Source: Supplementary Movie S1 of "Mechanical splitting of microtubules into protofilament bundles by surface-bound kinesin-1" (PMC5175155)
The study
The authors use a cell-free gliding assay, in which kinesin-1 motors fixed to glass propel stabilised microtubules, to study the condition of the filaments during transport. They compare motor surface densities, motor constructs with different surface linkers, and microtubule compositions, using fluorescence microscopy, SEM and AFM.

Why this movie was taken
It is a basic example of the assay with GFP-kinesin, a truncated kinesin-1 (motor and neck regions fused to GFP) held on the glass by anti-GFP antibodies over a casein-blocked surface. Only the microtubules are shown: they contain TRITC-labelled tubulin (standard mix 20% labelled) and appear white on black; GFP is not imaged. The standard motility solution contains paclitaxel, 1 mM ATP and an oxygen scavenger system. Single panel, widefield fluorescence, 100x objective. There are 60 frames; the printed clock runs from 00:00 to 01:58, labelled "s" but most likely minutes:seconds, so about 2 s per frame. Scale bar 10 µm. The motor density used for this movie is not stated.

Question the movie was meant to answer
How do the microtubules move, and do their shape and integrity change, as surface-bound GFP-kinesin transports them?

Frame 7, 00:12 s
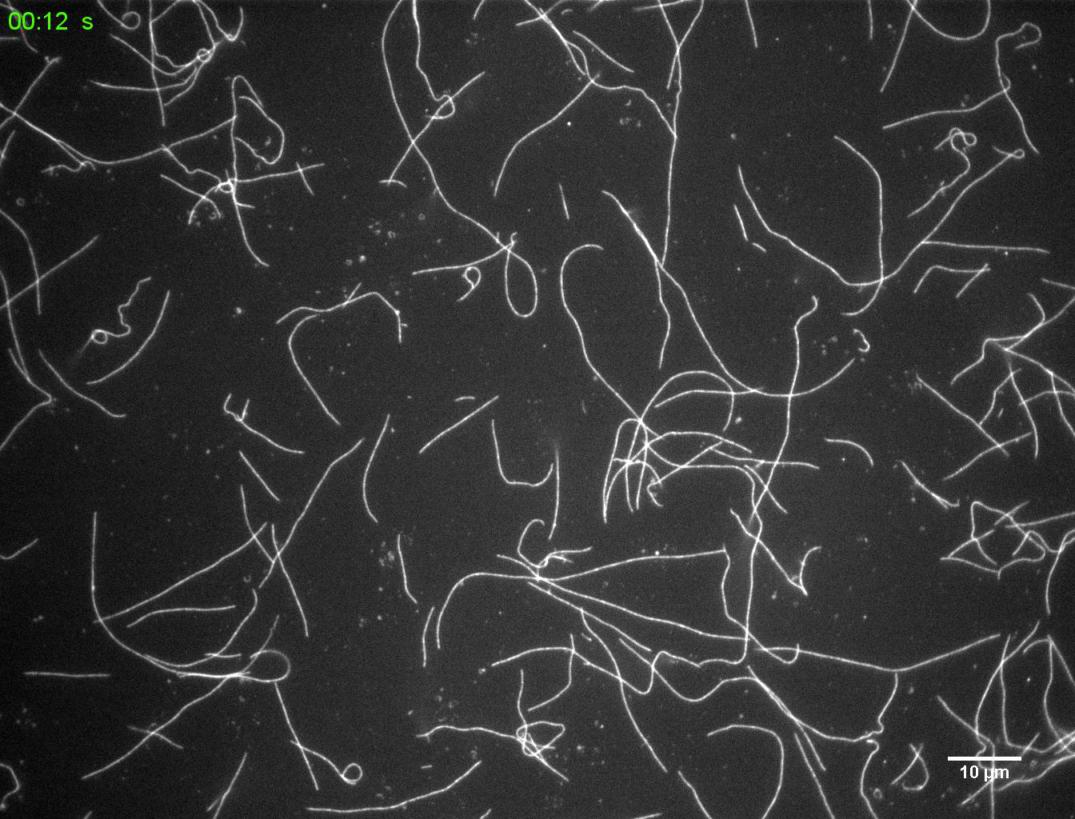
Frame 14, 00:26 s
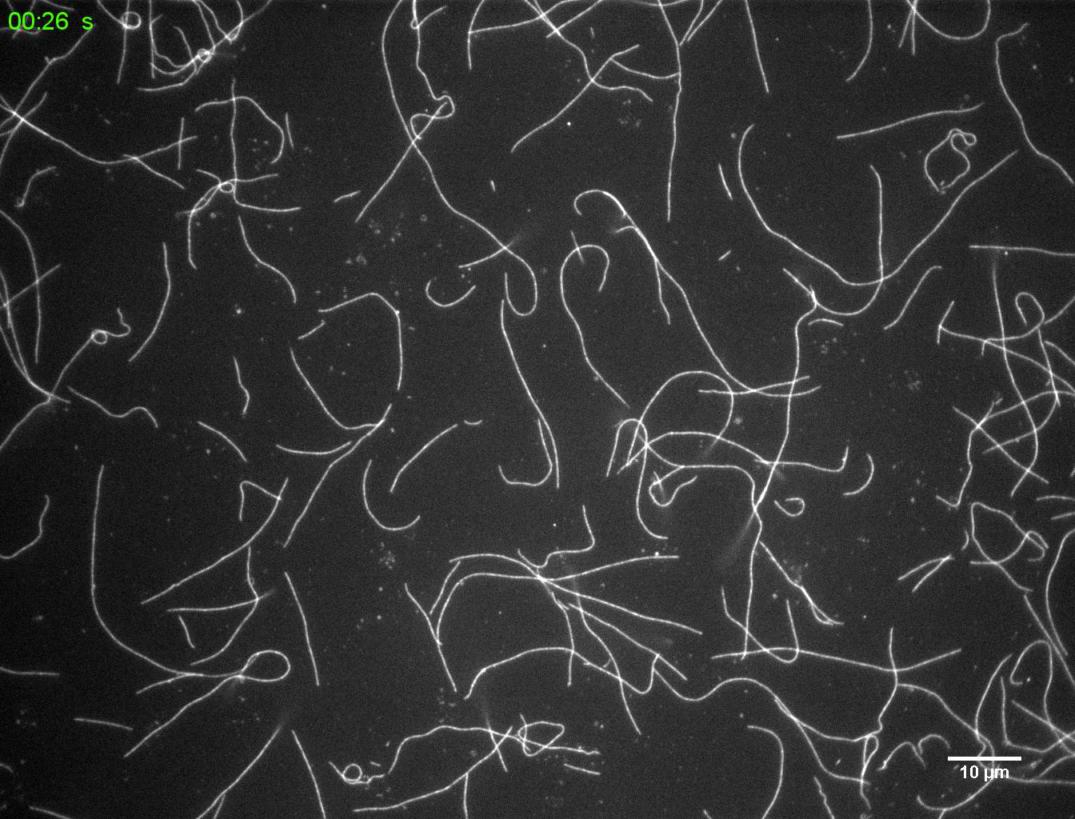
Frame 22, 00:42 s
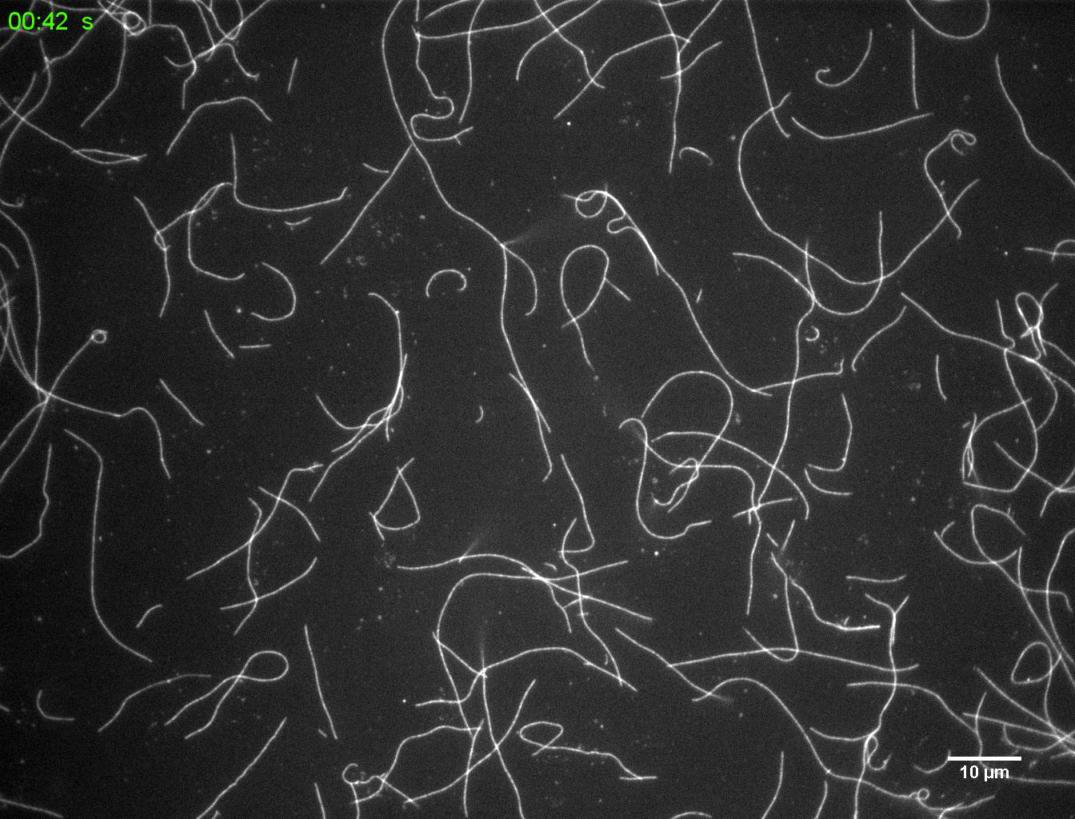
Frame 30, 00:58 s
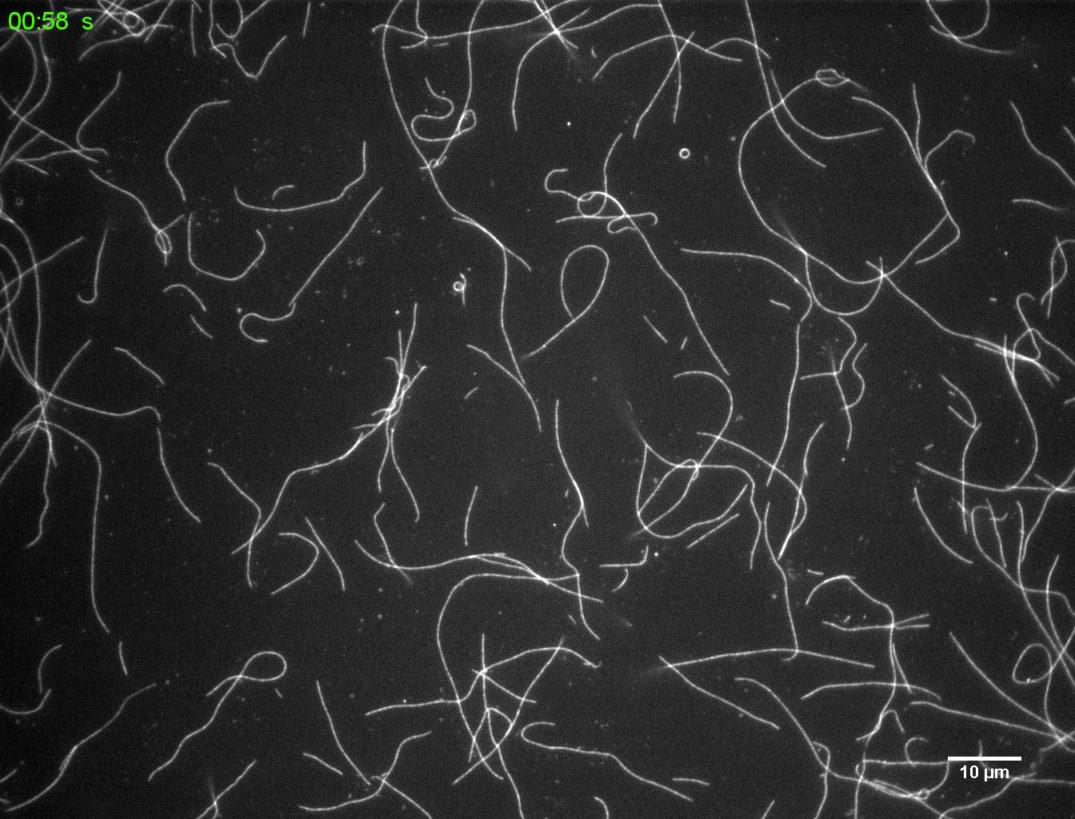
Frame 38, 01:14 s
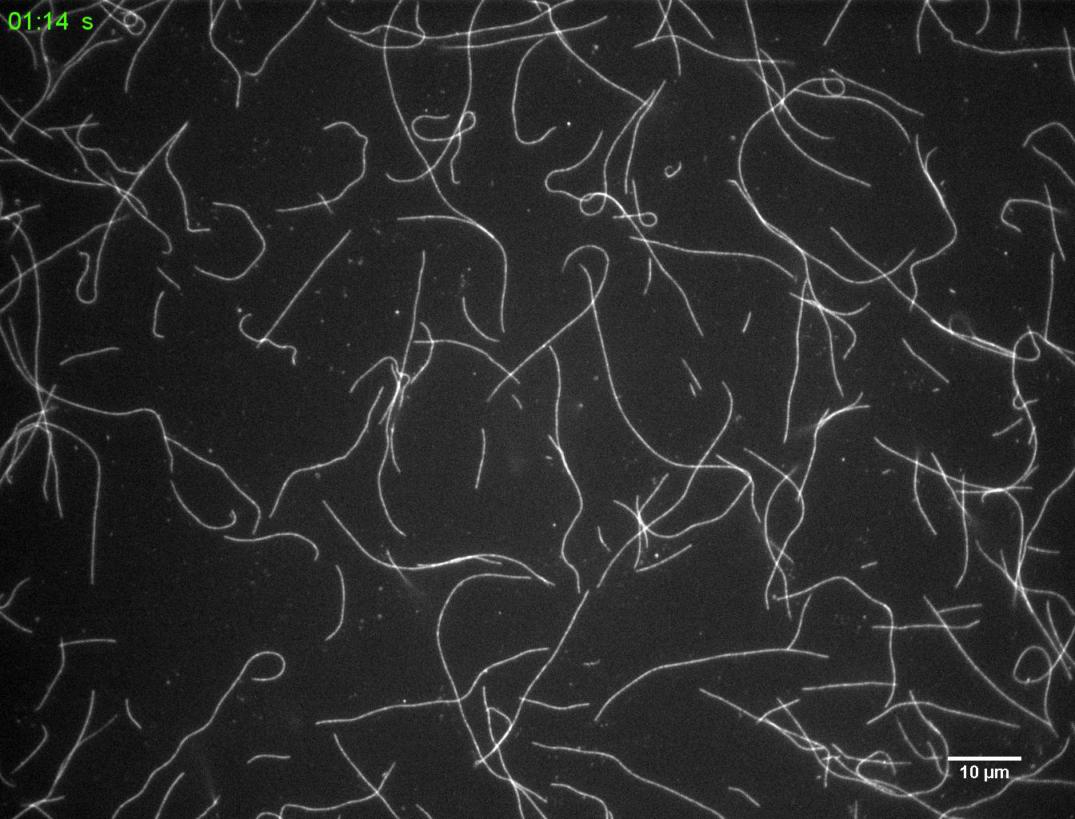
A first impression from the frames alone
Leading tip bends, forks lengthwise, drops a dim side piece, and the parent then curls into a tight ring. Seen: the tip turns aside (about 00:30) and forks into a brighter moving prong and a dimmer stationary one (00:32). The dim prong slides back along the advancing filament and is left behind by about 00:44. The parent closes a ring about 1.5 µm across, and a ring is visible at frames 27-31. The dim piece has roughly a quarter of the parent's brightness per length. Established: paclitaxel-stabilised tubes should not lose length through ordinary dynamic instability, and tip splitting with sharp turning is reported in another gliding assay [PMC5522458]. Inference: motors pull a group of protofilaments out of the tube wall, so transport itself can divide a microtubule lengthwise. The remaining open or asymmetric lattice may be what curls. The causal link to curling rests on very few events.

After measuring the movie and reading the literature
Split microtubule tip steers filament into a ring
A gliding microtubule splits at its front end and sheds one strand; a dim strand stays on the front while the filament curls into a small ring, and the filament goes straight once that strand is gone, an event the authors printed in their Figure S5.

Kinesin motors fixed to glass push stabilised microtubules along, and the first reader picked out one short filament that seemed to split and then curl. The event is real, in the one filament examined. About 5.5 µm long, it turns its tip sharply at 00:30 and forks at 00:32. A dim stub stays put and is free by 00:44, and the filament closes into a ring 1.3 to 1.6 µm across that lasts until about 01:02.

Brightness shows which part changed. The leading end is 0.86 to 0.95 as bright as the body in three frames before the fork, 0.58 to 0.68 in nine frames after it, and about 1 in two frames after the dim tip is lost. When the ring opens, that tip curls again, comes off around frames 40 to 42, and the filament goes straight. Among 340 other ends the median is 0.95, but 7.1% are as dim, so a dim end alone is not proof. The body also fades somewhat more than the field, by 10% against 3 to 5% at frame 22, so slight body loss cannot be excluded. The stub's brightness per length cannot be fixed at one quarter, because it is only about five pixels long.

The best account is that motors unzip the front end into two bundles, one left behind and one staying as a curved steering tip. The split and the order of events are seen. The number of protofilaments, the role of motors and the steering itself are inferred; the paper's electron and force microscopy show thin curved strands on other filaments. The reader's lengthwise split is supported. The idea that the remaining parent itself curls is less likely than steering by a short tip.

The source paper already reports this. Supplementary Figure S5 prints this very filament, its panels matching frames 14 to 43, with the tip-steering explanation in its legend. Fragment brightness and half-life in the text are of the same order as those measured here. Movies S2 to S4 all show splitting or a curved fragment, and S4 another tip-led circle. Figures 4 and S1 show few fragments with full-length kinesin, but no such movie is supplied, so absence was not tested. A later force-microscopy study links front-end splitting to abrupt turns.

The finding is a good reading of the movie, but it is the authors' own printed result.

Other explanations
1. Opened or thinned parent curls along its whole length (reader's wording): about 8%. For: mid-body loses 10% by f22 against 3-5% field fading. Against: the loss is far smaller than the 32-39% deficit at the tip in f18-22, and the body straightens after the tip goes.
2. Two overlapping whole microtubules: under 2%. Against: single-filament body brightness before the fork, dim prongs, stub with 6-7% of the signal.
3. Tip pinned on an inactive motor and a full-width piece snapping off: about 3%. For: sharp turn at frame 16 and a stationary stub. Against: dim moving tip present beside the stub. Pinning may still start the split.
4. Lattice-wide change to a curved state (Ziebert proposal, cited by the paper): about 3%. Against: straightening comes with loss of the dim tip.
5. Imaging artefact: under 1%.

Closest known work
PMC5175155 (source, opened, text read through the Methods): same event, same explanation, Fig. S5. Left as new: only the brightness profile of this one filament.
PMC5522458 (opened in part): high-speed AFM shows leading-end splitting with an abrupt turn. Same: split at the leading end and turn. Different: single protofilaments, lipid bilayer, fragments translate rather than circle.
PMC9719553 (not opened, abstract opening in search): gliding microtubules break at strong bends after tip pinning. Different: breaking, not seen there as lengthwise splitting.
PMC10505170 (not opened, abstract opening in search): convoluted paths from segmented tubulin isotypes; different cause.

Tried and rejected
Whole-parent thinning: the tip deficit is much larger than the body loss, but some extra body loss remains. End blur as the cause of the dim tip: the same filament's own front before the fork and after tip loss, its trailing end, and 340 control ends give about 0.85-1.0 in most cases, though 7.1% are as dim. Overlap of two filaments: signal budget does not fit. Repeated frames and saturation: none of note. Connected-component tracking failed when the filament met its neighbour at frame 23, so a fixed ring mask was used. In a check my ends for frames 34-35 were reversed; corrected in a check. Brightness of the leading strand in S4 was viewed, not measured. Searches found nothing closer.

